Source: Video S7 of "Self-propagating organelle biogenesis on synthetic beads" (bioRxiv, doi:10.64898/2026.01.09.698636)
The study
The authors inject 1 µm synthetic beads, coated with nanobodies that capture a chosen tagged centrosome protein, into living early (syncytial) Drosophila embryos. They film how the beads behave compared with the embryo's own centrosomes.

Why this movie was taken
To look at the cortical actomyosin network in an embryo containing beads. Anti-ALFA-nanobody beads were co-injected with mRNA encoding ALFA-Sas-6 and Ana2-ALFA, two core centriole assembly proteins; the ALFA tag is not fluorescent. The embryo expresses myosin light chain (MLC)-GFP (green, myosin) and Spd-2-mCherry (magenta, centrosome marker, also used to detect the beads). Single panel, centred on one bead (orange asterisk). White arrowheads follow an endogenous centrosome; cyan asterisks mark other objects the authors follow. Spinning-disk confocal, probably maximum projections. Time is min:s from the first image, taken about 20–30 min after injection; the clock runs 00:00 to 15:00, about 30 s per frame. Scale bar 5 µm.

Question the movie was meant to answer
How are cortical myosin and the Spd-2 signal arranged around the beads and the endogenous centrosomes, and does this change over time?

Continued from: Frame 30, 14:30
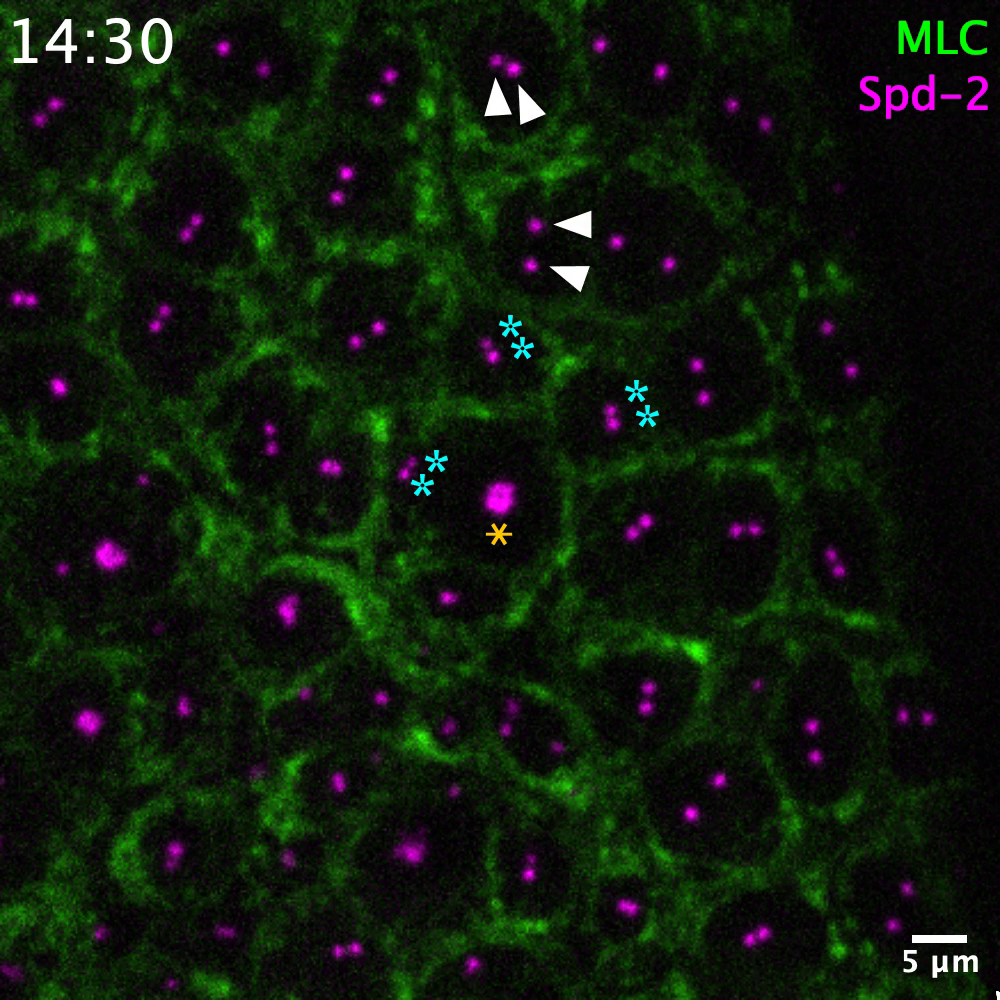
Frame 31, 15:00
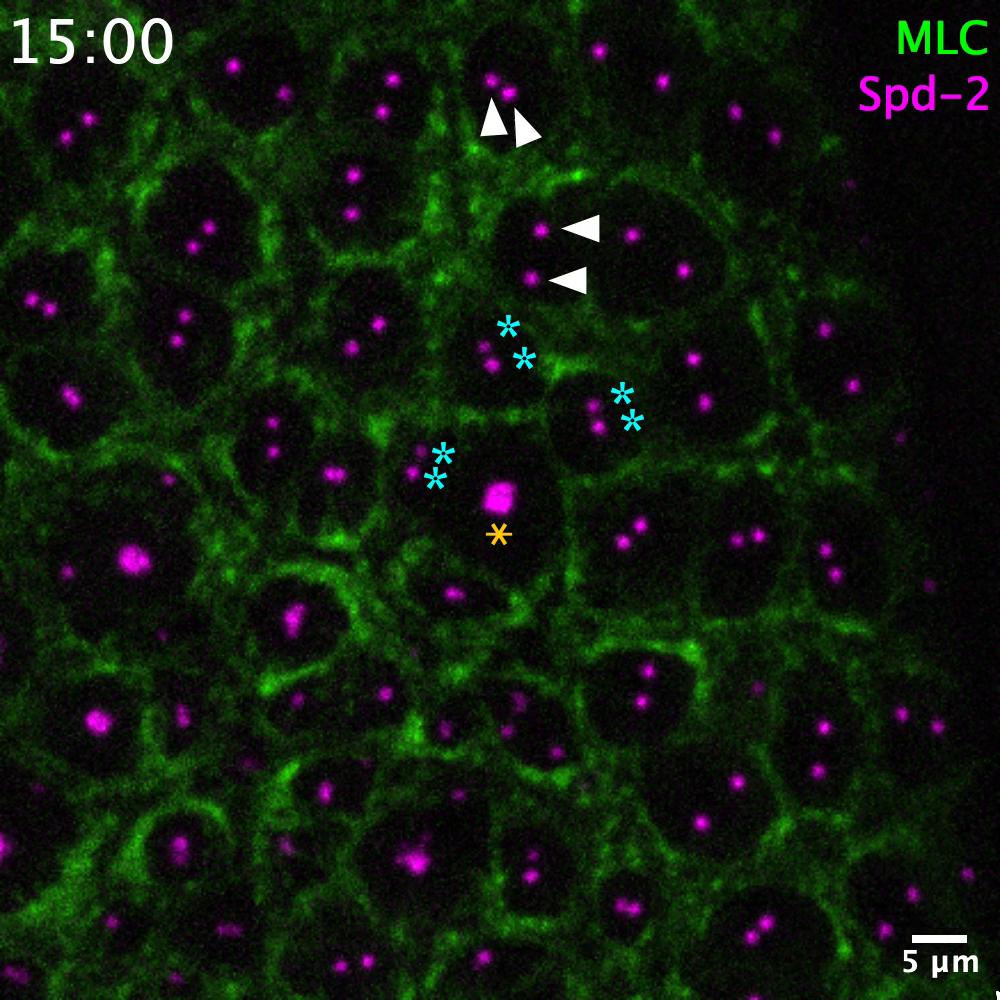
The satellites released by the asterisked bead are now separating like endogenous centrosome pairs. Their doublets all open, from about 1.2 µm to 1.8–2.1 µm, while most endogenous pairs gain 0.5–1.2 µm (the arrowheaded doublets go from 3.6 to 4.5 and 1.8 to 2.0 µm). This argues for two separable centrosomes per satellite, probably driven apart by microtubule motors. In two doublets one focus is dimmer, perhaps because a new daughter carries less Spd-2 than its mother.

MLC keeps consolidating into rims around rounder domains, probably as actin caps grow. The two far satellites gain clearer domains, about 9 µm wide, as a thin MLC strand now divides one of them from the neighbouring endogenous pair. The unmarked fourth satellite, still unsplit, also sits in a small domain of its own, strengthening the idea that satellites pattern cortex themselves. The satellite beside the arrowheaded pair's neighbour moves about 1.5 µm while that neighbour stays put, so flow alone cannot explain it.

The asterisked bead remains a single focus in its own clearing, its Spd-2 still brightening, while the other bead's projections become more distinct. The bright neighbour's two foci stay unsplit, so not every released body behaves like a centrosome yet.

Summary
In the syncytial embryo, the cell cycle sets when myosin can occupy the cortex, while centrosomes and Sas-6/Ana2 beads appear to set where it is excluded. At 00:00, MLC forms a network around clearings holding either a centrosome pair or a single bead. It falls to a minimum near 03:30 and again near 12:00–12:30, returning from about 04:00 and 13:00, probably as Cdk1 activity rises and falls; the second decline is already under way at 07:30. Endogenous poles separate to about 17–21 µm in each apparent anaphase, then split into doublets that move apart, giving a cycle of about 8.5 min. The asterisked bead starts as one Spd-2 focus, becomes lobed by 04:30, and by 07:00 has released three marked satellites and a fainter fourth. The marked three stay single through the second mitosis, while endogenous pairs act as spindle poles. They then elongate, split by 14:30 and separate by 15:00, as expected if each carried a centriole that duplicated and disengaged. The bead's own Spd-2 cycles too: it rises after the first mitosis to a peak near 09:30, falls by over a quarter by 13:00, then climbs to its highest level at 15:00. Endogenous foci follow a similar rhythm but peak near 08:00.

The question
The movie clearly answers how the two signals are arranged and change, but only partly why. Beads and endogenous centrosomes both occupy myosin-poor domains bordered by MLC (00:00, 07:00, 15:00). These domains become unreadable as cortical MLC falls (02:30, 10:00) and re-form when it returns. The asterisked bead's clearing is about 12–14 µm wide before the second mitosis and about 17 µm at 14:30. By 15:00 its two far satellites have clearings of about 9 µm and the fourth a smaller one, while the near one shares the bead's. The beads therefore probably organise cortex as centrosomes do. Without uncoated beads or centriole, microtubule and actin labels, the movie cannot show that Sas-6/Ana2 capture causes this.

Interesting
First, strong-Spd-2 beads tend to have larger clearings than dim beads or satellites, but loosely: at 00:00 one of the dimmest beads has a clearing nearly as wide as the bright ones. Recruited scaffold may help set the reach of cortical patterning; my confidence is low to moderate. Measuring Spd-2 against clearing area at matched cycle stages and depths, then reducing Cnn or depolymerising microtubules, would test this.

Second, beads differ in when they shed bodies. The asterisked bead releases satellites after the first mitosis but none clearly after the second, the bright neighbour sheds its first only at about 08:30, and another bead sprouts projections at 14:30–15:00. Each bead may need to reach its own threshold for seeding centrioles, or may exhaust its capacity; confidence is low. Longer filming with centriole markers, plus electron microscopy, could separate these. It could also show why the bright neighbour's foci remain unsplit, and whether the once-faint focus that brightened and elongated beside the asterisked bead is bead-derived.

Third, MLC clearly persists longer among the dim beads during the first loss, but hardly so during the second, while it returns earlier toward the embryo edge. Bead crowding could locally delay Cdk1's effect, or a mitotic wave could simply arrive late; the weak repeat lowers my confidence in a bead effect. A Cdk1 sensor in embryos with active, inert or no beads would distinguish these.

